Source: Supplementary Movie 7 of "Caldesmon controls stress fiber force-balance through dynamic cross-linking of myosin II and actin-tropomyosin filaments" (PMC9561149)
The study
The authors knock out Caldesmon, a protein that binds both actin and myosin II, in human osteosarcoma (U2OS) cells using CRISPR/Cas9, and test what it does in stress fibers, the contractile actomyosin bundles of non-muscle cells.

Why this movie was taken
It shows one live Caldesmon-knockout cell; a separate movie shows a wild-type cell for comparison. The cell sits on a fibronectin-coated circular micropattern, which standardises its shape. Green is a GFP-tagged actin filament marker (GFP-Lifeact in the movie legend; the Methods say GFP-tractin for this type of experiment), so brighter green means more labelled filamentous actin. The structures followed are transverse arcs, a type of actomyosin bundle. Single panel, spinning disk confocal, one frame every 10 s for about 20 min (printed clock 00:00:00 to 00:19:50). Scale bar 10 µm.

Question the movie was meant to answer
In a cell without Caldesmon, do the actin bundles move or change their arrangement over 20 min, and if so in what direction, how fast and how?

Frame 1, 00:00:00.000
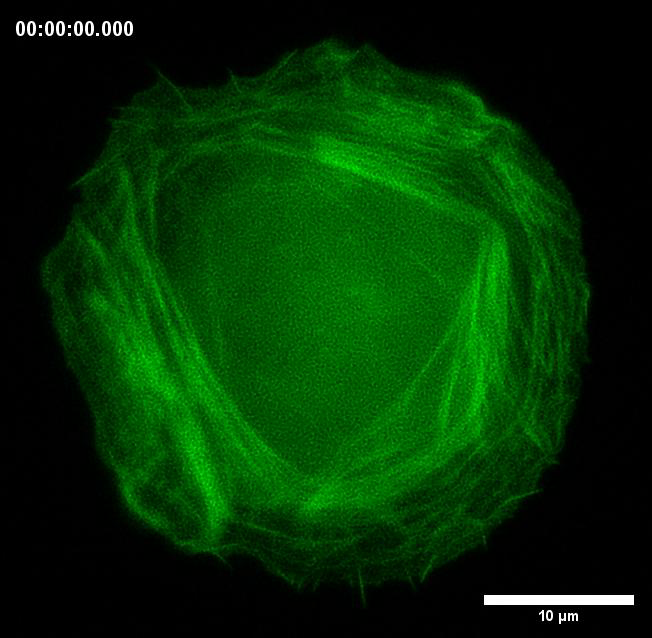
This U2OS cell lacks Caldesmon yet still builds thick actomyosin bundles, so Caldesmon is not strictly needed to form them; what one frame cannot show is whether they move normally. The actin reporter marks filaments only, so myosin II and adhesions are unseen here. In other spread cells, actin polymerises at the edge, and short filaments and myosin II are swept inward, aligning and fusing into transverse arcs parallel to the edge. Myosin contraction and pull from adhesion-anchored radial fibers help drive this flow. Caldesmon binds both actin and myosin II, so losing it could alter bundle contraction, cross-linking or turnover, and with them the inward flow.

The circular fibronectin island holds the cell in a disc about 36 µm across, so later changes should mostly reflect internal dynamics rather than migration. Fine, loosely packed filaments fill the periphery, short spikes, probably filopodia or retraction fibers, project from the edge, and the thickest bundles lie further in. These run as nearly straight sides around a roughly triangular centre with only diffuse signal, probably the nucleus and thicker cell body. Straight sides meeting at corners suggest bundles under tension, rather than a smooth ring. On the lower left, a broad bundle runs out almost to the cell edge, perhaps ending at an adhesion.

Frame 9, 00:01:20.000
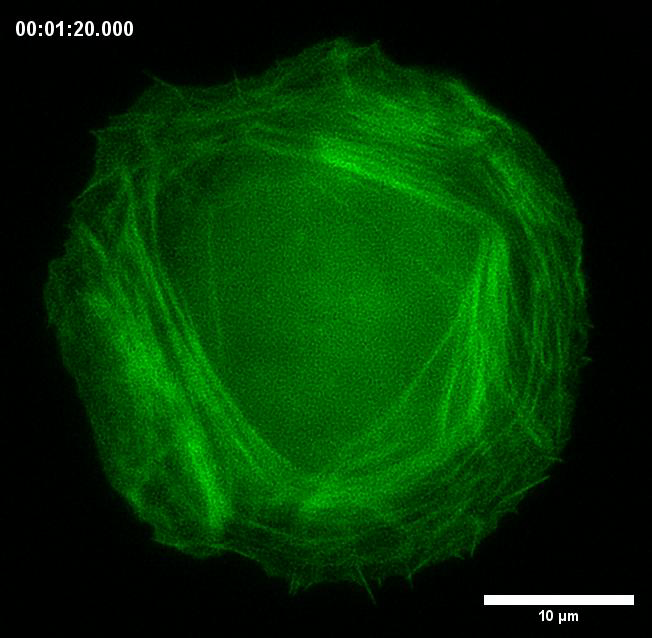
The cell remodels its edge actin within tens of seconds, while its actomyosin bundles creep toward the centre too slowly to see from frame to frame. Followed as a group, the fine peripheral arcs drift inward at about 0.04 µm/min and the bundles framing the centre at about 0.02 µm/min, so neither moves more than about 0.1 µm in these 80 s. A wild-type cell on the same pattern moves its peripheral arcs at roughly 0.15 to 0.2 µm/min and its inner bundles at about 0.1, so flow here looks slow from the start, although that is one cell against one and the interval is short. The framing bundles keep their straight sides and corners, consistent with contractile pull nearly balanced by anchorage or cell-body resistance, though tension is not measured.

At the margin, the dense actin rim beside the broad lower-left bundle thins within roughly 40 s, probably as a small ruffle disassembles or flattens. At the upper left, the edge advances by about half a micrometre between spikes, and one long spike, probably a filopodium, starts to swing down toward the edge. Peripheral actin assembly therefore continues without Caldesmon; whether its filaments feed the arcs is not yet visible.

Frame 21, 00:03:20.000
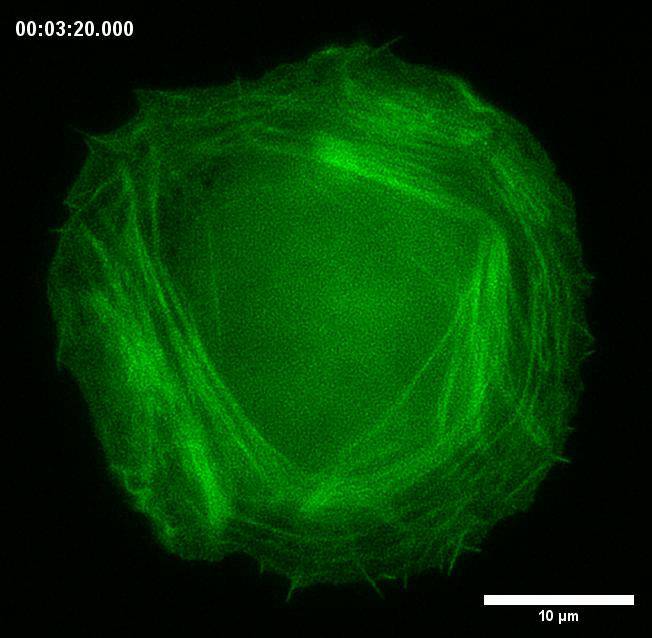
The cell turns one of its edge spikes into actin lying parallel to the margin, the first step by which it could feed new filaments into its arcs. The long spike at the upper left, which had begun to swing, lies flat along the edge by about 2:40 to 3:10. Other cells fold filopodia down in this way, add myosin II and make arcs from them (PMC2910478); myosin is unseen here. At the left margin, edge actin also moves inward at about 0.4 µm/min, roughly ten times faster than the arcs behind it. Those arcs and the framing bundles keep creeping inward at about 0.04 and 0.02 µm/min, less than 0.1 µm in these 2 min.

Beside the broad lower-left bundle, a dense actin rim builds again by about 2:00 and crumples into an indented fold, then breaks into ragged patches by 3:20. The earlier thinning was therefore one phase of repeated ruffling, probably branched actin assembling and collapsing. The broad bundle itself keeps its place, but from about 2:30 a thin actin strand appears next to it, running toward the ruffling margin. It could be new filaments forming there or splitting from the bundle.

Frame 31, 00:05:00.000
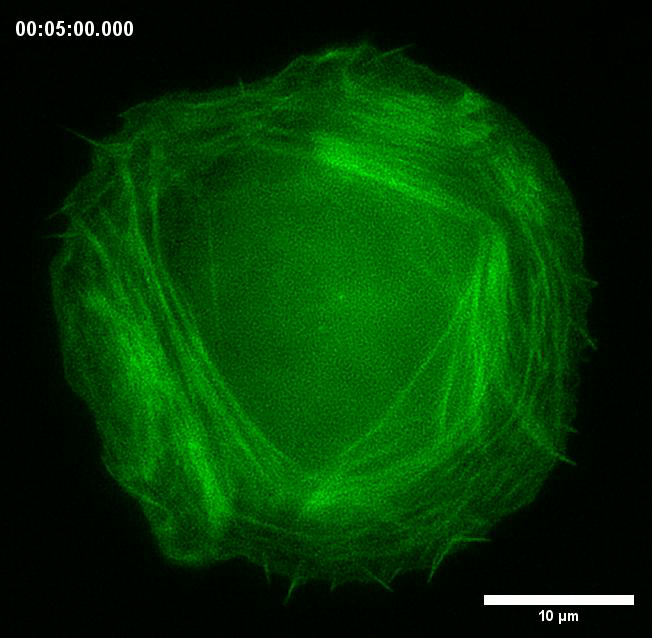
The Caldesmon-null cell passes edge actin into its arc network. The spike that had folded down at the upper left comes away from the membrane by about 3:50 to 4:30, shifts inward by roughly 0.5 to 1 µm, and by 5:00 is a strand several micrometres long in line with the peripheral arcs. Recruitment of spike filaments into arcs can therefore work without Caldesmon, at least here; whether myosin II drives it cannot be seen.

The strand slows as it arrives, because the arcs it joins move only about 0.04 µm/min and the framing bundles about 0.02. The left framing bundle has nevertheless gained about 0.3 µm toward the centre since the start, so it is slow rather than stationary.

Beside the broad lower-left bundle, the ragged actin patches give way to a rounded lobe with a thin, dense actin rim by about 4:10 to 4:40, and the rim then dims. This is probably renewed cortical or branched actin assembly, although a bleb regaining its cortex could look similar. The strand next to the bundle brightens into a distinct limb, so actin near this active edge is reorganising even though the framing bundles keep their shape.

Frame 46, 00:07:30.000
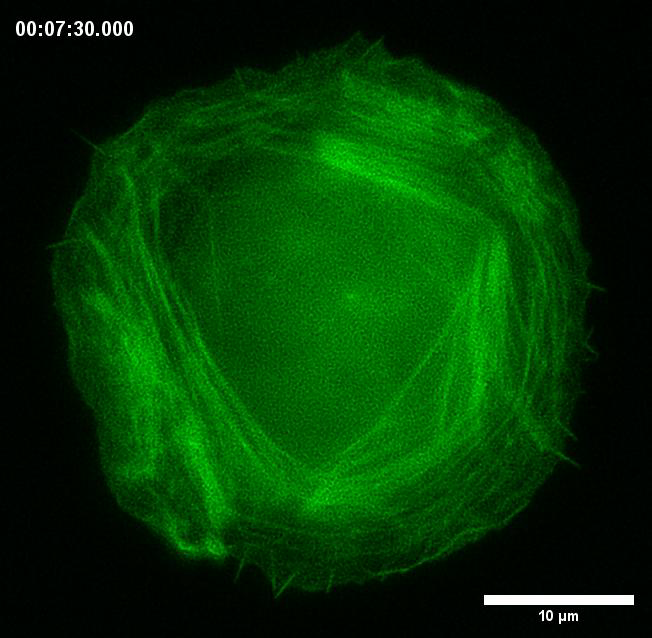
The cell now shows two flow zones: edge actin runs inward quickly, then almost brakes when it reaches the arcs. At the upper left, a second thin line of actin along the margin moves inward at about 0.4 µm/min from 5:00. The strand that came from the folded spike, about a micrometre further in, has slowed to roughly 0.05 µm/min and persists among the arcs. In spreading fibroblasts, adhesions set such a boundary between a fast lamellipodium and a slow lamella (PMC2535565); adhesions are not marked here. The peripheral arcs continue at about 0.04 µm/min and the framing bundles at about 0.02, some four to five times slower than in a wild-type cell on the same pattern. Firmly held bundle ends or weak net shortening could explain the brake, and actin alone cannot separate them.

At the outer end of the broad lower-left bundle, dense actin gathers from about 5:20 and persists to 7:30 as the lobe beside it draws in slightly. This is probably a collapsed protrusion compacting against the bundle tip, perhaps at an adhesion. At the lower-right margin, protruding spikes give way by about 5:50 to a thin actin line along the edge, again suggesting that spikes fold into the cortex.

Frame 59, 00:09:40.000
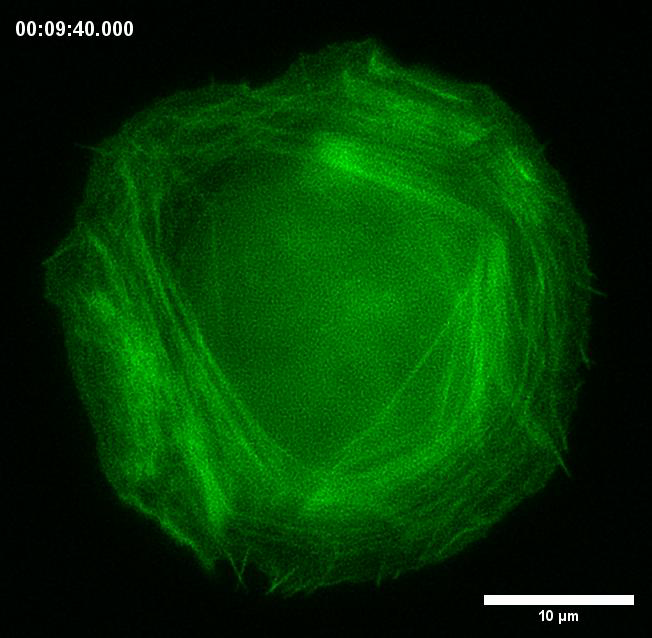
The cell dismantles some edge actin and draws the rest inward until it meets the slow arcs. The thin line at the lower-right margin moves in by about 0.5 to 0.9 µm and loses contrast as it nears the outer arcs, while the edge beside it retracts slightly; whether its filaments are absorbed or disassembled is unclear. At the outer end of the broad lower-left bundle, the dense knot spreads along the membrane by about 8:10 to 8:40. It leaves a thin, straighter rim that the cell pushes out slightly past the bundle, so this was probably a transient fold or ruffle rather than actin compacting at an adhesion.

At the top, a short fold and fine strands parallel to the edge appear, and the strand on their right slides inward at about 0.2 to 0.3 µm/min. These could be arc precursors, or another ruffle.

The framing bundles creep on at about 0.02 µm/min on average, but unevenly. The left one has gained about 0.6 µm since the start, while the upper one has not moved measurably. The thin strand along the lower-right side of the centre has bowed less and less, its middle moving about 0.6 µm inward, as expected if it shortens between held ends.

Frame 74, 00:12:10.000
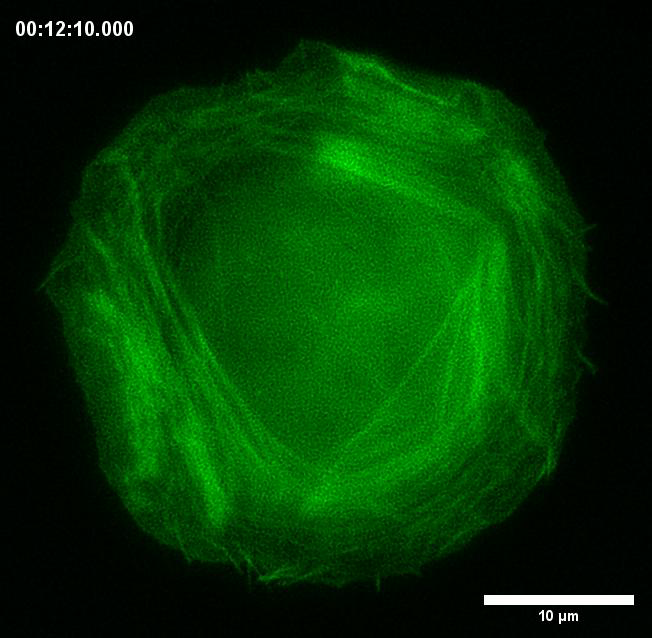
The Caldesmon-null cell carries edge actin inward at the top and recycles it elsewhere, while its bundles keep their slow, uneven creep. The short fold at the top lengthens into a strand several micrometres long, parallel to the margin, and its right part moves inward by about 0.6 µm, at roughly 0.25 µm/min, while the edge on its left protrudes. This is a good arc-precursor candidate. It slows as it comes up against the dense bundles of the upper right, where flow is nearly absent.

Next to the broad lower-left bundle, the cell loses its dense actin rim by about 11:00, then rounds the margin out by roughly 0.7 µm, leaving a smooth, dim edge. Ruffling has probably given way to thin lamellipodial spreading. Neighbouring spikes at the bottom fold together and flatten along the edge, and two at the lower right converge at the tip of a radial bundle, probably feeding filaments into the cortex.

Peripheral arcs move at about 0.04 µm/min and the framing bundles at about 0.02. The thin strand on the lower-right side of the centre keeps moving toward the centre at about 0.07 µm/min, which supports progressive straightening.

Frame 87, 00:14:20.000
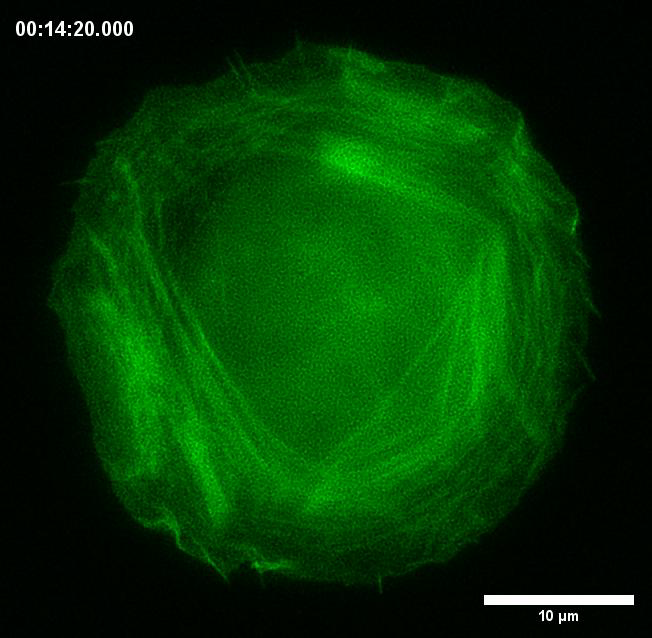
The Caldesmon-null cell loses its top arc candidate just where fast edge flow meets the nearly still bundles. The strand shortens from about 12:50 and is gone from this boundary by 14:20, having stopped advancing about 2 µm inside the edge. It could have disassembled, left focus or merged with the dense actin behind it; no new bundle is seen there. At the lower right, two converged spikes fold into a compact streak, which draws in at about 0.4 µm/min and then fades, another case of spike actin entering the cortex.

At the bottom margin, the membrane bows inward between two spikes by about 12:50 to 13:20. Cortical tension between anchored points could produce this notch, which then narrows. Beside it, the cell builds a dense, folded actin rim from about 13:40 near the broad lower-left bundle, restarting the ruffling that had quietened. New spikes also extend at the upper left.

Peripheral arcs still advance at about 0.04 µm/min and the framing bundles at 0.03, with the upper bundle fixed. The thin strand along the centre's lower-right side dims late, perhaps losing filaments or leaving focus, yet it continues to move inward more slowly.

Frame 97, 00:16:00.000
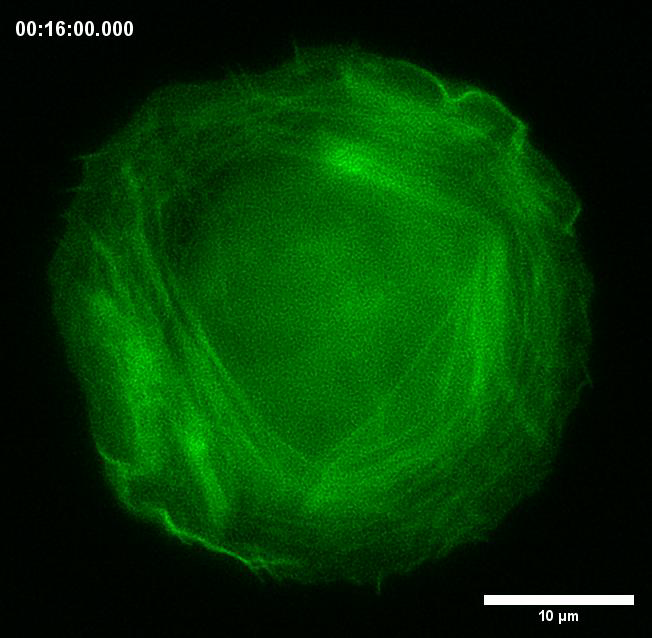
The Caldesmon-null cell pulls its margin in at two sites and concentrates actin along it, while its arcs keep their slow creep and do not speed up in response. Next to the broad lower-left bundle, the folded rim smooths out and by 16:00 joins the neighbouring edge patch as one nearly straight, dense line, drawing in about 1 µm where the spike stood and erasing the notch. This could be a ruffle folding back, or a cortical bundle pulled taut; myosin is not visible, so contraction is only a guess. At the upper right, from about 15:10, the margin forms two lobes with thin actin rims and a retracted cusp between them, suggesting uneven local retraction.

A compact actin focus appears within the broad bundle by 15:10 and persists, perhaps from local compaction. Peripheral arcs drift inward at about 0.03 µm/min and the framing bundles at 0.02, with the upper bundle still fixed. The thin lower-right strand is distinct again, so its earlier dimming was probably a focus change rather than filament loss. It now shows a slight corner partway along, as if another strand were pulling on it there.

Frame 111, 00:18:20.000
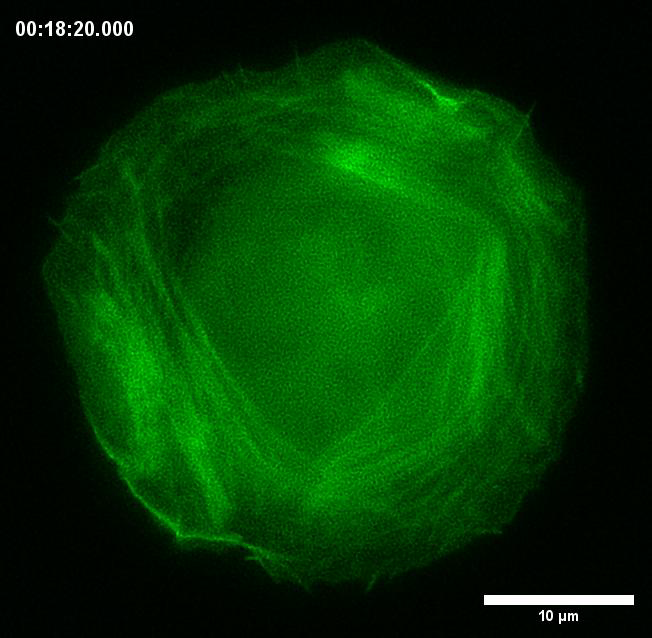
The Caldesmon-null cell reshapes its edge actin into a smoother, perhaps tensed border, and draws a dense knot of it inward toward the upper bundles. Next to the broad lower-left bundle, the dense line buckles by about 16:20 to 16:50, then resolves by 17:10 into two segments meeting at a corner. The segment below the bundle tip draws in by roughly 0.6 µm, while the ragged margin on the other side smooths into a thin, continuous rim by 18:20. A fixed corner with smooth sides suggests cortical actin pulling between attachment points, although collapse and flattening of a ruffle could look similar.

At the upper right, the two lobes flatten and dense actin collects at the cusp between them, probably as folded membrane compacts there. The cusp moves inward at about 0.25 µm/min, the same fast edge flow seen before, while the bundles a few micrometres behind it stay put. The cell edge advances by about 0.5 µm at the left, top and right.

The focus in the broad bundle disperses, so any compaction was transient. Elsewhere, peripheral arcs creep inward at about 0.03 µm/min and the framing bundles at 0.02.

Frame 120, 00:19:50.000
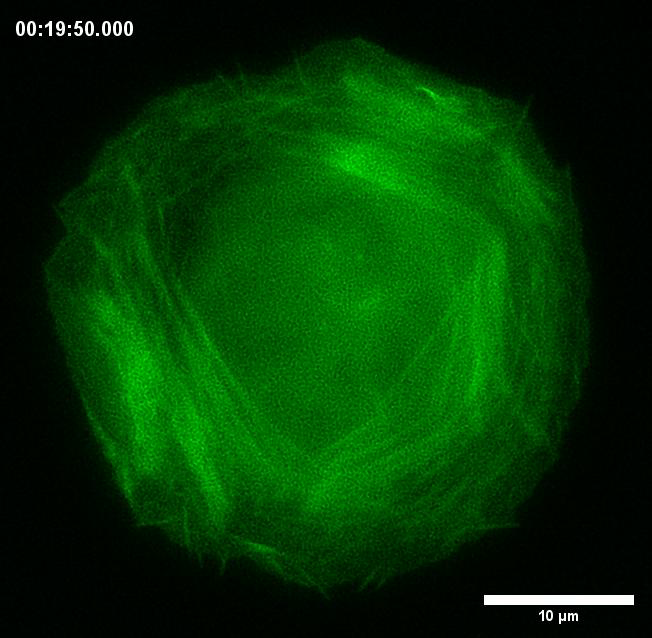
The Caldesmon-null cell takes its dense edge actin apart and pushes the membrane out past it. Beside the broad lower-left bundle, short spikes sprout at the fixed corner by 18:40, and the rim thins and breaks up over the next minute. The edge then advances by roughly 0.5 µm with new spikes, probably driven by fresh actin assembly. One rim remnant ends up inside the cell mainly because the edge passes it, though it also drifts inward by about 0.2 µm. The actin at the upper-right cusp shrinks as the edge fills out around it. The rim's quick loss without visible recoil weakens my earlier reading of a tensed border and favours a ruffle.

The peripheral arcs and framing bundles keep drifting at about 0.03 µm/min. Small steps have added up: over the movie the left framing bundle and the arcs of the lower and right periphery move about 1 µm toward the centre, while the upper bundle stays within 0.1 µm. The cell therefore has centripetal flow, but slow and uneven. In a wild-type cell on the same pattern, bundles travel 1.5 to 3 µm in the same time from every side. That contrast fits a role for Caldesmon in flow, but one cell of each kind cannot prove it.

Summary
This Caldesmon-null cell builds thick actomyosin bundles and keeps their triangular layout for 20 min, yet its network is not still. Peripheral arcs creep toward the centre at about 0.04 µm/min and the framing bundles at about 0.02. The steps are invisible between neighbouring frames but add up to about 1 µm on the left and around the lower and right periphery by 19:50. The upper framing bundle hardly moves. The thin strand on the lower-right side of the centre straightens steadily, its middle moving about 1 µm inward.

The outer 2 µm behaves differently. Edge actin there runs inward at about 0.2 to 0.4 µm/min, then brakes where it meets the arcs. At the upper left, one spike folds flat along the edge (about 3:00), comes away from it (about 4:00) and lines up with the peripheral arcs by 5:00, where it persists. Other edge structures, notably the top strand (9:40–14:20), travel inward but fade at this boundary. Beside the broad lower-left bundle the cell ruffles (2:00–5:00), forms a dense border (16:00), then dismantles it and protrudes past it (18:40–19:50). Fine filaments blur slightly late, probably from focus change or bleaching.

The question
Largely answered for this cell. The bundles do move, toward the centre, but slowly and unevenly: 0.03 to 0.06 µm/min on the left and across much of the lower and right periphery, and close to zero for the upper bundle. A wild-type cell on the same pattern moves about 0.1 µm/min near the cell body and 0.15 to 0.2 in the periphery, from all sides, so flow here is roughly four to five times slower. Arcs keep parallel tracks, and I could not find clear fusion, which in wild-type U2OS cells accompanies flow (PMC4714978). Rearrangement is limited to straightening, actin redistribution in and beside bundles, recruitment of edge actin, and fast edge remodelling. One cell of each kind, without a myosin signal, cannot show that Caldesmon loss causes the slow flow, or how.

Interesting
First, the flow has a brake. Edge actin slows several-fold about 2 µm inside the edge, where the arcs begin. In spreading fibroblasts adhesions set such a boundary (PMC2535565). Sure of the change in speed, unsure of the cause; image paxillin and myosin II with actin in wild-type, knockout and rescued cells.

Second, a spike becomes part of the arc network, so this route, known from melanoma cells (PMC2910478), can work without Caldesmon. Fairly sure for this one spike; count such events, with myosin imaging, in both genotypes.

Third, the cell builds a dense actin limb beside the broad lower-left bundle. It emerges from about 2:30, is distinct by 5:00 and persists. It could be bundle splitting or growth toward an adhesion. Sure of the change, unsure of the cause.

Fourth, the near end of the bright stretch in the upper bundle shifts almost 1 µm along its length, mostly after 10:00, while the bundle does not move inward. Filaments may slide or exchange unevenly, though focus or bleaching could mimic this. Low confidence; photoactivate a stripe of actin to separate sliding from turnover.

